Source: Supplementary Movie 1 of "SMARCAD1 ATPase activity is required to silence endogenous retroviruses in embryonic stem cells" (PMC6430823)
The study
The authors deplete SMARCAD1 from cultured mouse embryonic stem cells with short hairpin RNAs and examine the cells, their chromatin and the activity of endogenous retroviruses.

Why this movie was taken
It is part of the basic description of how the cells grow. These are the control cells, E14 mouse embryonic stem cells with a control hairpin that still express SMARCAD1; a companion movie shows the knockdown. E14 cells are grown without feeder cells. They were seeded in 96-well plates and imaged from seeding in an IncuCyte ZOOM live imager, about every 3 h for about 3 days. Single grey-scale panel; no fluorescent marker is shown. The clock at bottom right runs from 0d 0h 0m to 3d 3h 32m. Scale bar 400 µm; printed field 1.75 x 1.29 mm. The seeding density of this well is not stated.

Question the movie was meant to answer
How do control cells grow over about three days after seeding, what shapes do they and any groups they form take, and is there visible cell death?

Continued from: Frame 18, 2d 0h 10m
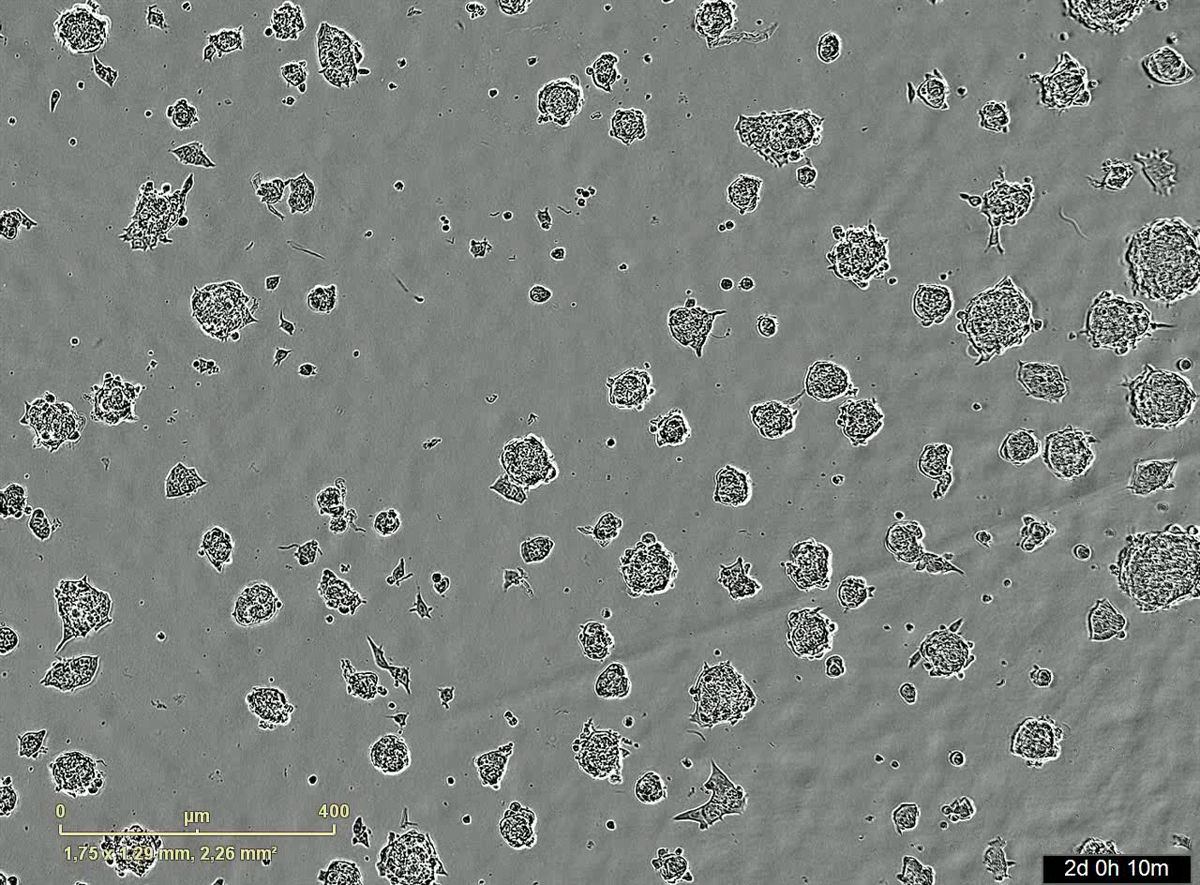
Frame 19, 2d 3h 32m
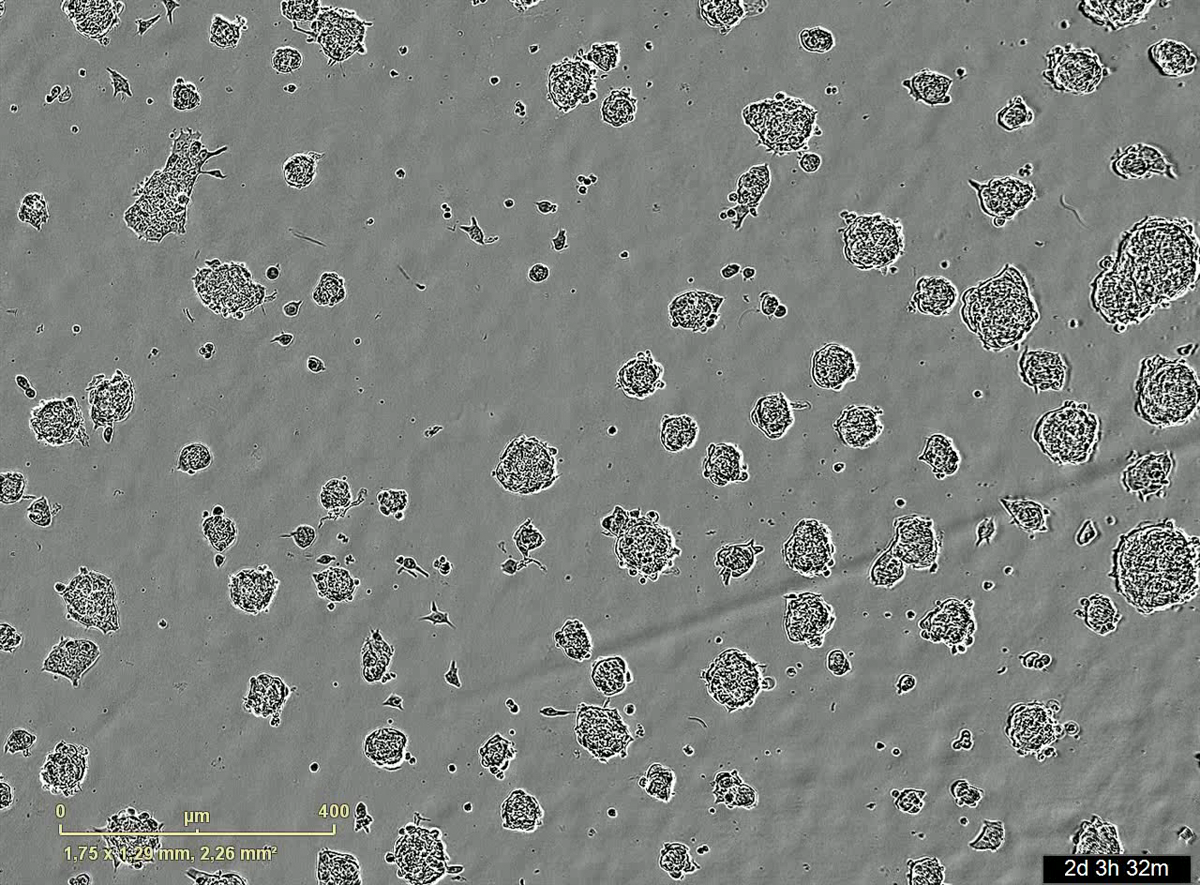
The colonies are fusing quickly, and several that had joined or spread earlier are now compacting. On the dense side, two neighbours became one smooth colony about 95 µm across within 3 h; its footprint equals the two combined, so merging explains the jump without invoking division. Beside it, the largest colony joined a spiky neighbour but keeps a cleft and an internal boundary, so E-cadherin contact probably has yet to mature there. A small colony appears to have moved about 50 µm to dock on another, whose trailing cells were drawn in.

The flat 130 µm fusion from the last interval has rounded to about 110 µm, and a colony with leg-like protrusions lost them, as expected if cortical tension overcomes spreading. In the sparser area the opposite happened: a spiky colony probably absorbed nearby angular cells and stretched into a flat sheet about 160 µm long.

Small round bodies persist, some possibly dead, but no colony is breaking down.

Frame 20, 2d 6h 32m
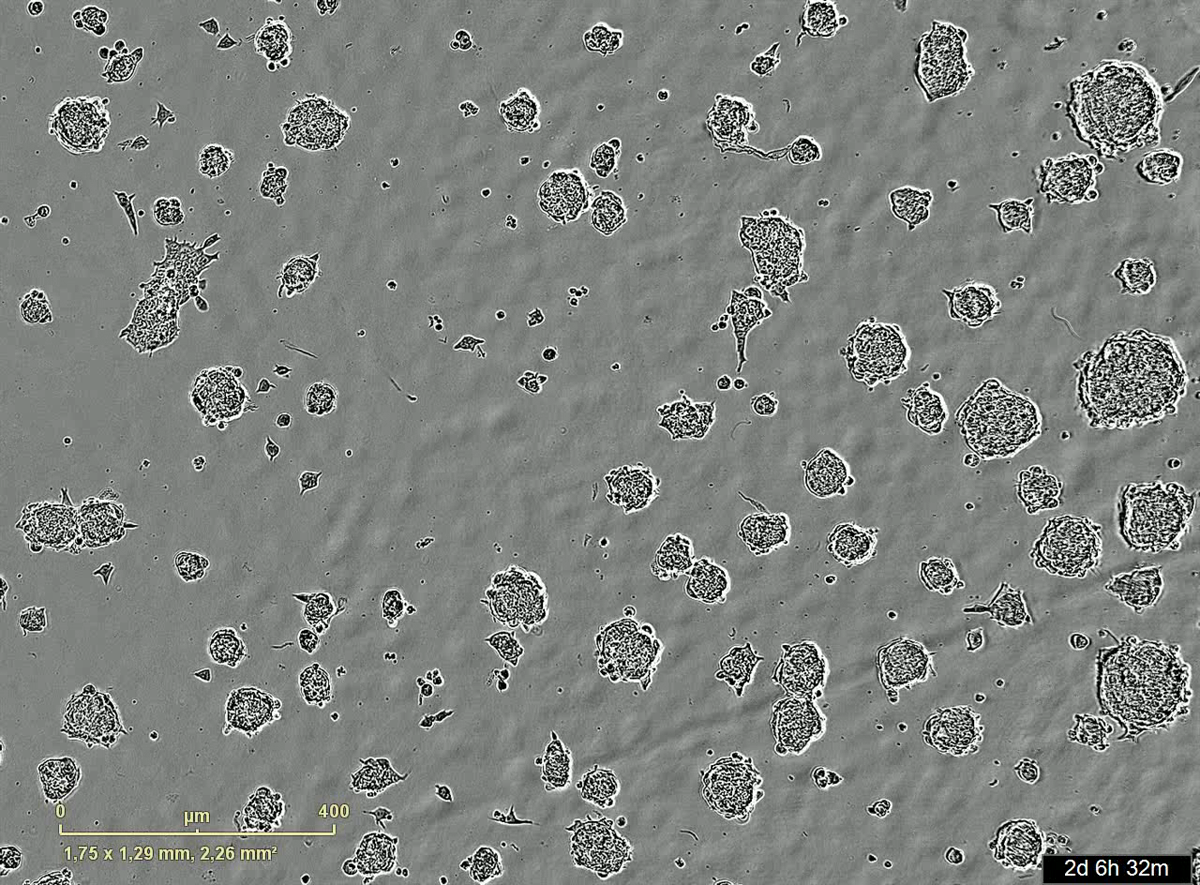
The colonies are maturing their earlier contacts while starting new ones; the common displacement of the whole field is a stage shift, not migration. The largest dense-side colony has lost the cleft and internal boundary it shared with its spiky neighbour and is now one oval mass about 165 µm across. A two-lobed colony nearby also became a single rounded body, and another drew in the bead-like cells along its rim. E-cadherin contacts probably spread across each junction before cortical tension smoothed the outline.

At least two pairs, one in each area, closed their gaps but still show two lobes, so they are probably at an earlier stage. Growth by division may have helped bring their edges together.

Spreading persists: the flat sheet in the sparser area has not rounded up, a tailed colony stretched further, and the other very large dense-side colony put out pointed edge processes. Small round bodies remain, their viability unresolved, but no colony is disintegrating.

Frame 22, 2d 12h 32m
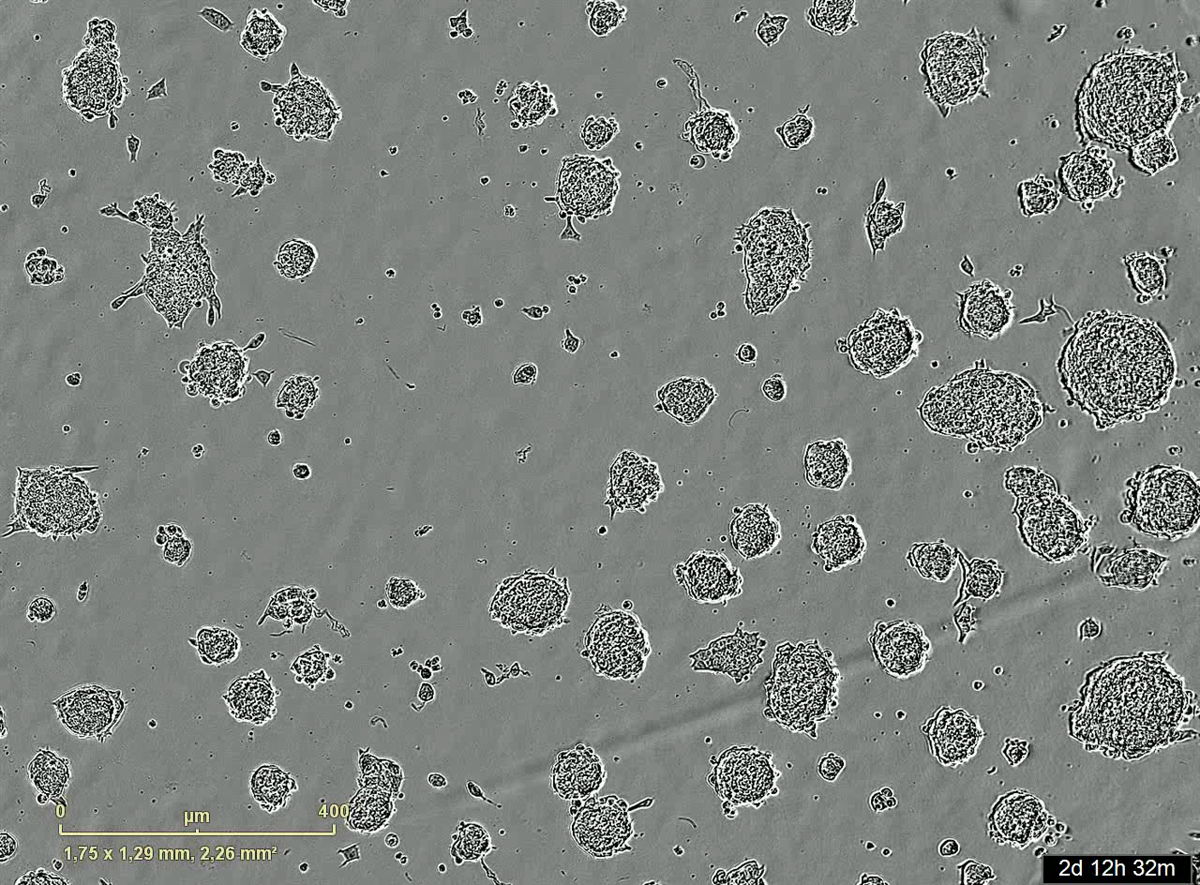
The colonies are finishing the fusions seen at the last note and starting new ones. The two pairs that still showed two lobes became single masses within 3–6 h, but both ended with angular or spiky edges, so losing the internal boundary does not guarantee rounding. On the dense side, a colony met a smaller neighbour across a sharp boundary by 3 h, then became one egg-shaped mass about 185 µm long. Another pair there remains pear-shaped, probably with E-cadherin contact still extending. The tailed colony was also absorbed by its larger neighbour.

One very large dense-side colony rounded and widened to about 170 µm without visibly taking in a neighbour, which favours division, though flattening could contribute. The other enlarged partly by absorbing a small colony beside it.

The sparse-side sheet still extends long, probably actin-driven processes and now touches a small group. A few clusters of tiny round bodies have neither spread nor moved, which fits dead cells or debris; colonies remain intact.

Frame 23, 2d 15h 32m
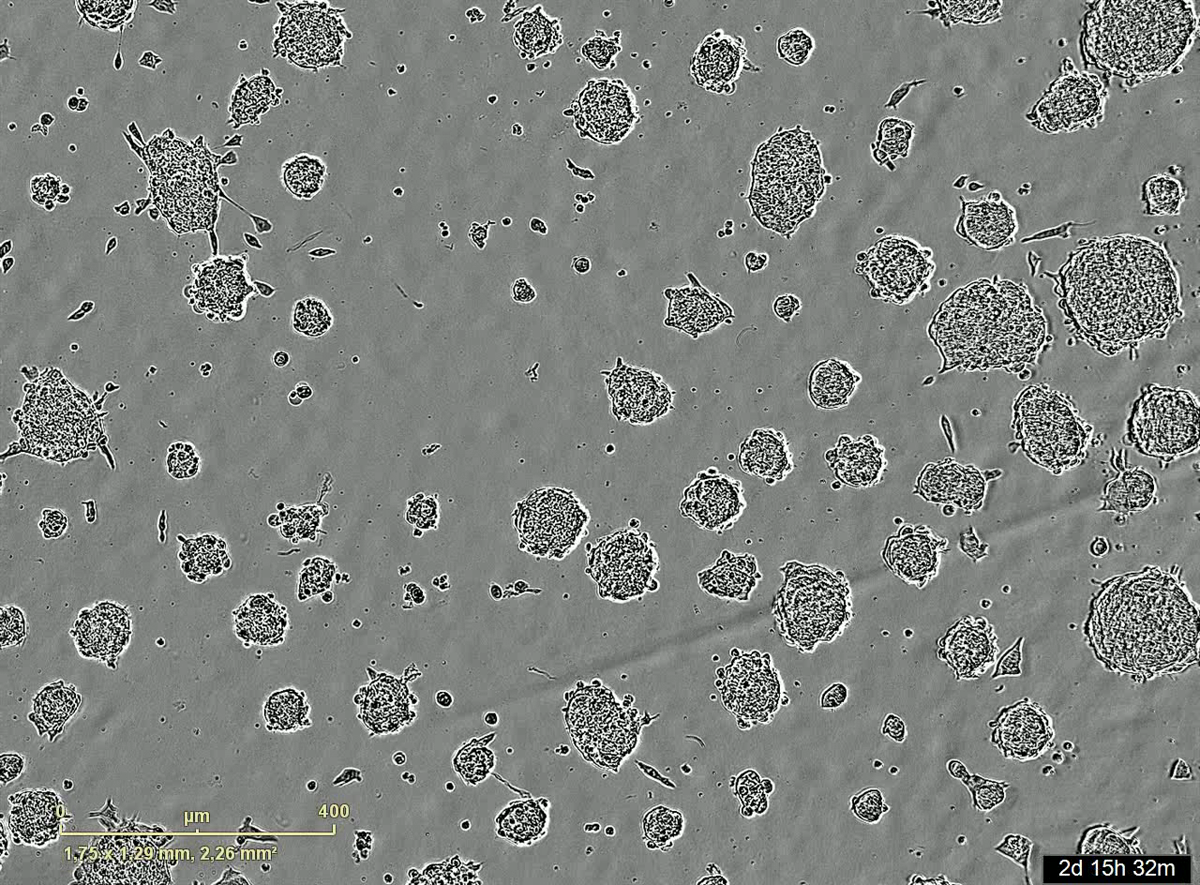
The colonies finished most of their open fusions within these 3 h, so junctions between touching groups are being resolved quickly across the field. On the dense side, the pear-shaped pair became one oval about 130 µm long, and the egg-shaped mass lost its narrow end and broadened, though one pointed corner remains. Two smaller neighbours nearby became a single mass about 105 µm wide. Further pairs merged on the sparse side but kept spiky edges. E-cadherin contacts probably spread first, with cortical tension still working against spreading at the rim.

The largest rounded dense-side colony widened slightly, to about 180 µm, without an obvious fusion, again favouring division.

The sparse-side sheet absorbed the small group it touched, yet stays flat. It sends thin processes outward, one reaching the colony below, and more single cells now surround it; some probably migrated out.

Tiny round bodies persist, some probably dead, but no colony is breaking down.

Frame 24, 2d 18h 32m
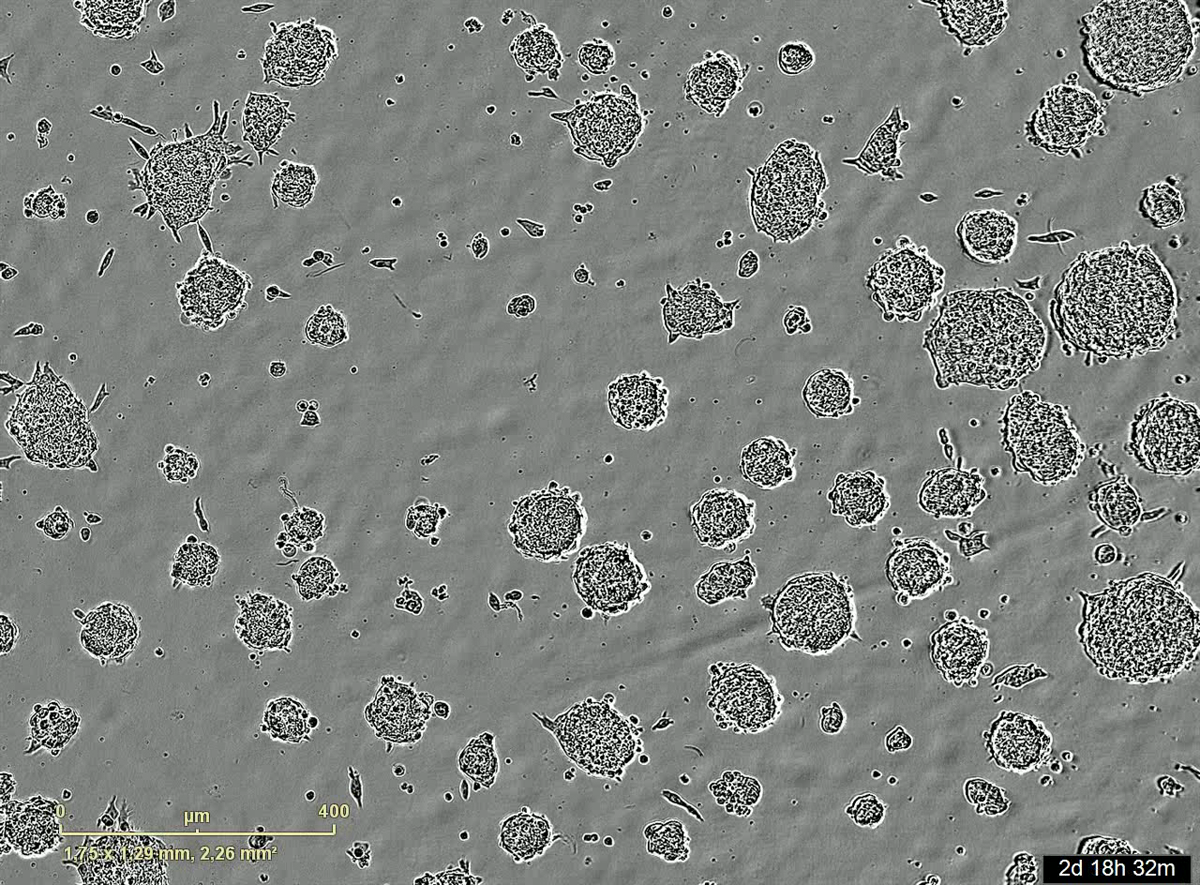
The colonies are mostly reshaping rather than fusing in these 3 h, with cohesion and spreading each winning locally. On the dense side, a two-lobed colony smoothed into one oval and a neighbour with an angular rim became round; between the areas, a flat angular colony drew in to a compact one about 90 µm across, as cortical tension would do. Conversely, a rounded, bead-edged colony, a lower, lumpy one and a small angular group flattened and put out pointed processes, probably driven by actin.

A rounded dense-side colony has nearly closed its gap with a very large neighbour, but their boundary remains clear. The largest colony stayed about 180 µm wide, so its small earlier widening is weak evidence for division.

One spindle cell was replaced by a short chain of cells beside a colony, which fits division, though a cell leaving the colony could look the same. The sparse-side sheet became spikier, and the next colony flattened toward it.

Small round bodies remain, with no colony collapse.

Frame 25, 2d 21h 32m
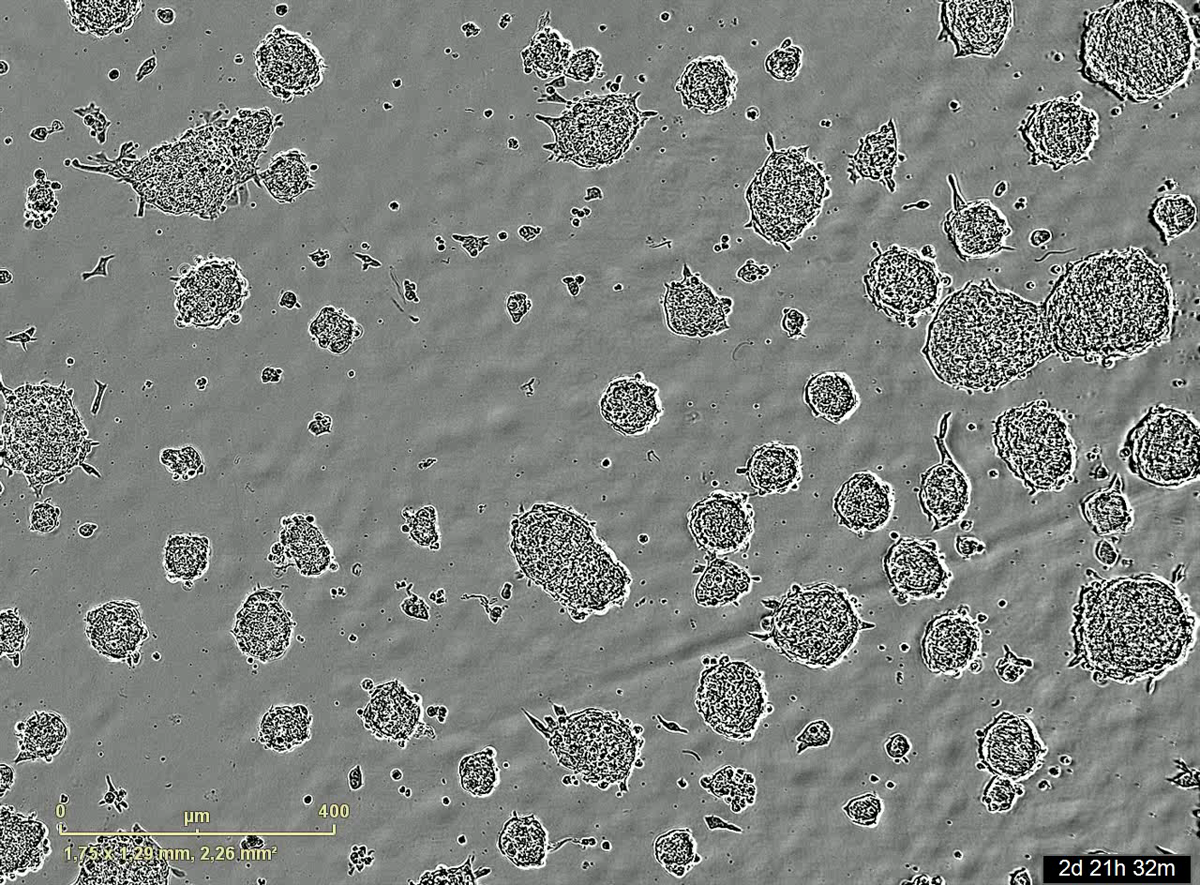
The colonies are fusing again, and some now join as large bodies. On the dense side the two very large colonies met along a broad front, forming a two-lobed mass about 370 µm long. It keeps a deep waist, so contact has spread faster than the whole could round up. Between the areas, two rounded neighbours already form one oval about 210 µm long with no visible boundary, so integration there took under 3 h. Smaller pairs have only docked, keeping their junctions.

On the sparse side, the spiky sheet merged with the colony that had flattened toward it, and the body now touches a third. Long processes still reach outward on the free side, so cohesion and actin-driven spreading act together. Elsewhere one colony's side projections disappeared, while another stretched into a long tail continuous with cells beside it, showing either recruitment or migration outward.

These jumps in size are mergers, so they say little about division. Small round bodies persist, some possibly dead, but no colony is disintegrating.

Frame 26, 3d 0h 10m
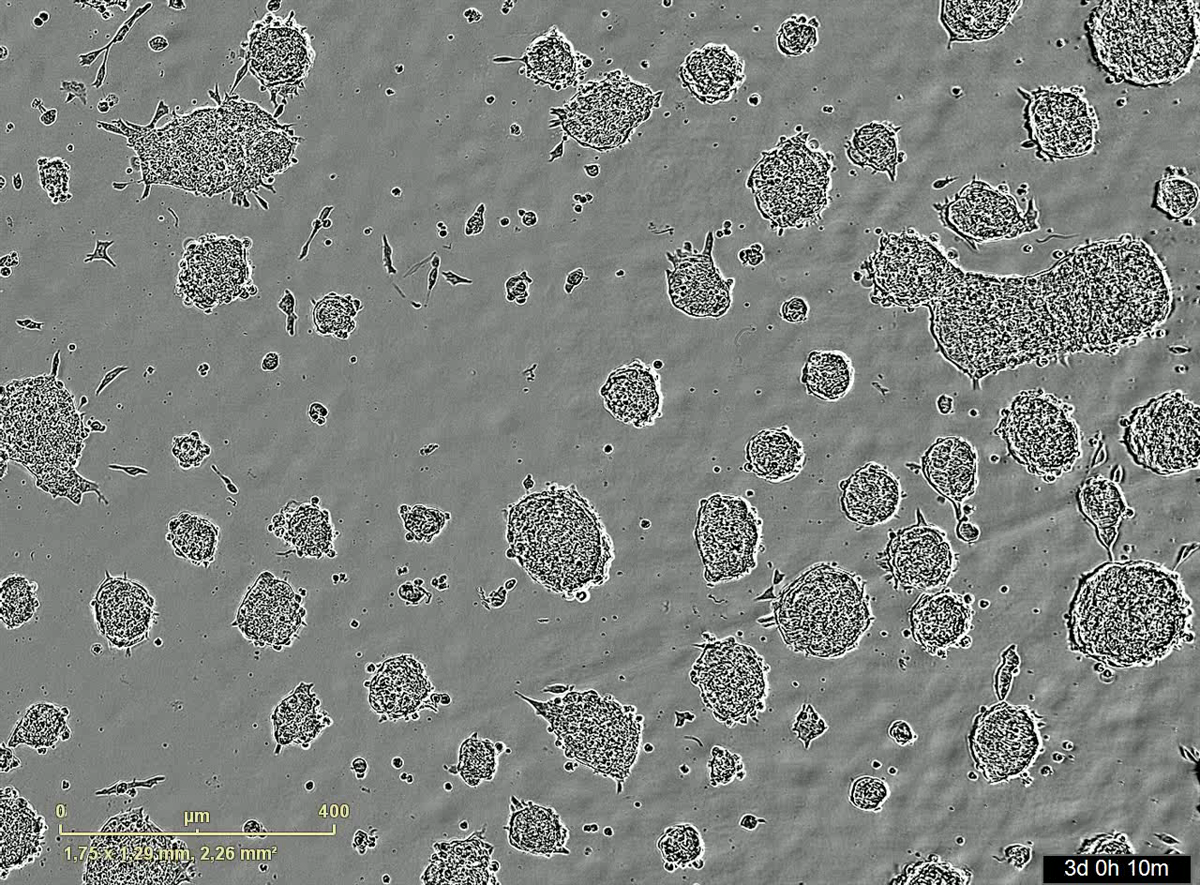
The colonies are now integrating the large fusions they had just begun, within about 2.6 h. On the dense side, the waist between the two very large colonies widened from roughly 80 to 130 µm and their boundary faded, while the third colony beside them joined, making one body about 450 µm long. Its smooth concave upper edge and pointed lower corner suggest a cortex under tension, still held at adhesive anchor points. Between the areas, the 210 µm oval drew in to a nearly round colony of about 160 µm, and the docked pair beside it became one.

On the sparse side, the sheet took in the third colony, still visible as a rounded patch, and processes bridge toward the next. On the dense side, one tailed colony lost its tail and now has a stalk to a small cluster opposite; another tapers onto a large neighbour.

More spindle cells occupy the sparse area, probably from clumps spreading or cells leaving colonies. Small round bodies persist without colony collapse.

